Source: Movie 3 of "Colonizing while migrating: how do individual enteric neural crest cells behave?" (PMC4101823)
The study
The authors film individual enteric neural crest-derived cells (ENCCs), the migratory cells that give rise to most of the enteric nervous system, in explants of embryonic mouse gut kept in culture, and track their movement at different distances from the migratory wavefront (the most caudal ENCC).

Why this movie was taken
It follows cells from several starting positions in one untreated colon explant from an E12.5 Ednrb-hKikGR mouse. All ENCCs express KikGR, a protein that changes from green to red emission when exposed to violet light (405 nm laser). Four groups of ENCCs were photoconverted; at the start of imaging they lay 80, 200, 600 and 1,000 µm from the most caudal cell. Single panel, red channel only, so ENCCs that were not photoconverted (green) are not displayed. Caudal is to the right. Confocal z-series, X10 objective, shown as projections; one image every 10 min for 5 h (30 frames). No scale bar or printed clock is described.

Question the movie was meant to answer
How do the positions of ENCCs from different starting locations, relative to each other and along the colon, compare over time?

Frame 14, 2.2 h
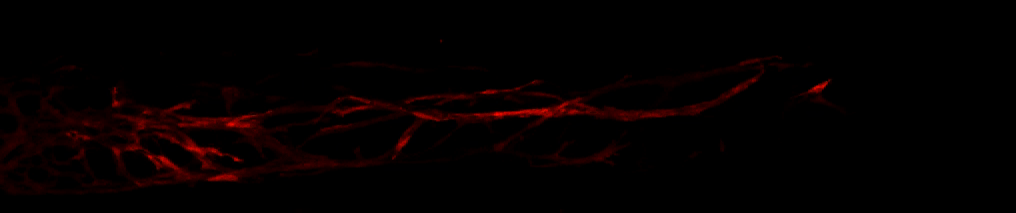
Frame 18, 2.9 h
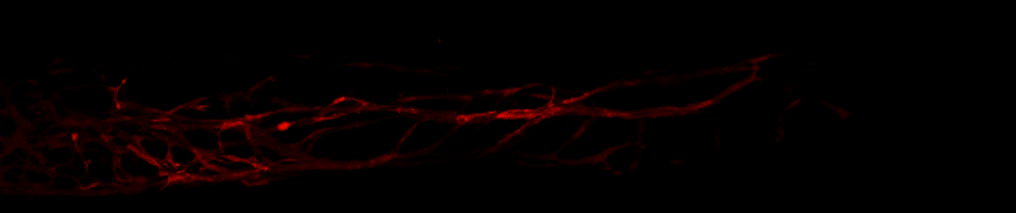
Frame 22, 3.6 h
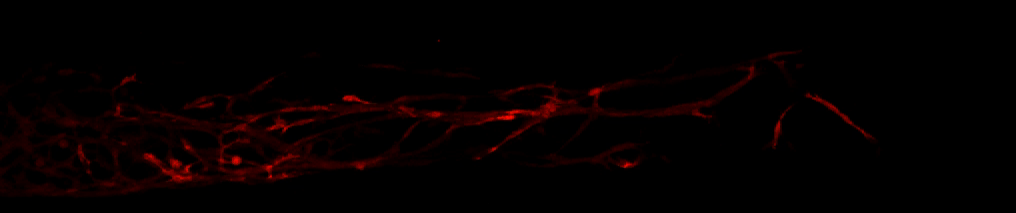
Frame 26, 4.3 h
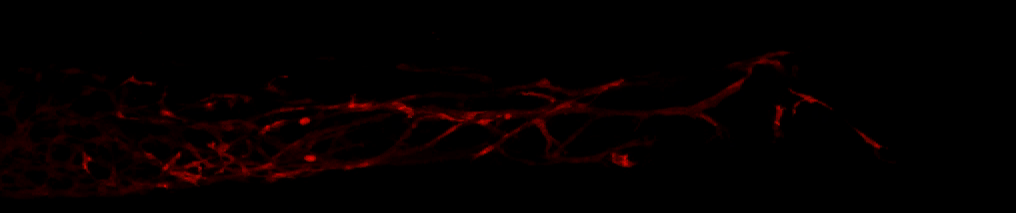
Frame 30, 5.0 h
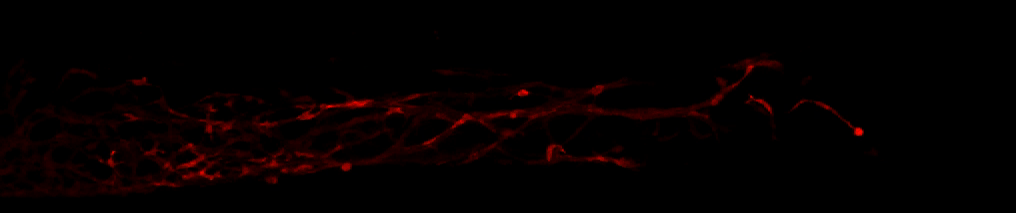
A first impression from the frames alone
The leading element becomes one long thin body, then two bodies, with no round stage seen between. Seen: at 3.3-3.4 h the leader has one swelling with long processes. At 3.6 h it is an even, thin element. By 3.8-4.0 h two separate bodies lie end to end along the same line. Other compact spheres in this explant stay round for about 10-20 min or longer, so a normal rounded division would probably have been caught by 10 min sampling, though a fast one could be missed. Inference: two overlapping cells slid apart, or a cell divided while still stretched, or one cell shed a large cytoplasmic piece. Each would mean something different for how the front gains members.

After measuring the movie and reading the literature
Two touching front cells may have slid apart
In one event, a bright shape at the front of migrating gut nerve-precursor cells stretched into a rod and became two bodies; without a nuclear label it cannot be settled, but two touching cells moving apart is likelier than a division missed between frames.

The deciding tests cannot be run: this movie has no nuclear label and its green channel is not shown. What follows concerns one event in one explant.

Seen: between 3.3 and 4.0 h a bright element at the wavefront goes from a swollen body with processes to an even rod about 120 um long, then to two bodies about 85 um apart. Its red signal is conserved within 2% through the split and shared about 57:43, so one labelled mass was partitioned.

The single starting body is doubtful. At f21 the raw pixels hold two lobes about 12 um apart. The element carries about twice the signal of the one lone neighbour, and each product roughly one such unit. The caudal product rounds at the end with about 13k. If that is mitosis, which is unproven, it had not divided about 1.2 h before. These points favour two apposed cells moving apart (about 66%). They are indirect: a cell ready to divide could also carry double, and the reference is one neighbour.

Could a round stage have been missed? I followed six round bodies to apparent division or elongation, four here and two in Movie 5, and 6 of 6 were round in at least two successive frames by eye. My strict detector confirmed this for only one of the four here. Figure 2D stays round for 30 min. Against this, Figure S2E runs from rounding to divided in about 10 min, and one Movie 5 division is two-lobed and then drawn out along its strand within 15 min, much as here. Ordinary division therefore keeps about 24%. Division while stretched gets 5%, with no supporting case; shedding 4%.

The movie holds a trap. Between f19 and f20 the leader brightens tenfold and most of its neighbour two- to sixfold, while the nearby strand stays at 1.05x and nothing shifts. Reconversion or a changed focal range would do this; the passages read mention neither. The leader's cell number cannot be carried back through it. Figure 5C' shows green cells at this front from the start, invisible here.

Separation of neighbours is ordinary in this tissue. In Movie 6 a red cell leaves an apparently continuous strand without rounding (1 of 2 movies viewed for it). The paper says neighbours rarely stay in contact for two hours, and legend S2C describes a departure. Figure 5E prints this separated pair without comment. The nearest paper is thus the source itself. What remains is an undescribed instance, not a new behaviour; its mechanism is untested.

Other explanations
(a) Ordinary mitosis between frames, about 24%. For: f21 lobes 12 um apart; near-equal shares; Fig S2E goes from rounding up (31.5') through fully round (38.5') to divided (42') in about 10 min; in Movie 5 a cell at (359,126) is round f112-113, two-lobed about f115 and drawn out along its strand by f116-118 (5-min frames), much like f21-f22 here. Against: f20 is angular with filopodia, so everything must fit in one 10-min gap; 6 of 6 bodies stayed round for at least two frames (4 at 10 min, 2 at 5 min); Fig 2D is round at 35, 50 and 65 min. After three of the four main-movie spheres (B, C, D) the paired peaks lay only about 5-12 px apart in the first frames they could be paired, versus 50 px for this event, but those cells sit in crowded network and my pairing there is uncertain. 
(b) Division while stretched, little or no rounding, about 5%: not excluded, 0 supporting cases. 
(c) Shedding of a large piece or dying fragment, about 4%: 43% of signal, shape changes and persistence to 5 h oppose it; final rounding could be death. 
(d) Artefact making the split, about 1%: the step is at f19-f20, and the two bodies persist as separate swellings (at f30 the threshold joins them by a thin process).

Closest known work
Nearest: PMC4101823 (source, opened): same tissue; two-colour legends and Movie 6 show ENCCs separating, and S2E a short division. Left as new: only this single undescribed instance, no new behaviour. PMC4096386 (commentary, opened): rotating leadership of ENCCs; no split event in passages read. PMC9129880 (opened): zebrafish trunk crest leaders mostly divide during migration; different species, no unrounded division in passages read. PMC4610218 (opened): endothelial tip cells round up at mitosis (n=15) while filopodia persist and daughters stay joined by a thin bridge; different cell type, relevant to rival (a).

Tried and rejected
First crop missed the leader because the prompt sheets are not full-width; redone. Line-profile totals were contaminated by the neighbour; replaced by connected components. Automatic sphere detection was too strict: of bodies A-D it scored only B in two frames, so the 4 of 4 in the main movie is by eye. Six Movie 1 candidates were viewed; none gave a clear division, so Movie 1 adds no case. Four other Movie 5 candidates were not clear divisions and are not counted. An earlier front cell is round at about f5-f6 but its two-cell outcome is unclear, so it is not counted. Saturation: 0-2 px f20-f28, 3-7 px f29-f30. Cause of the f19-f20 step unresolved: second photoconversion or changed z-range.

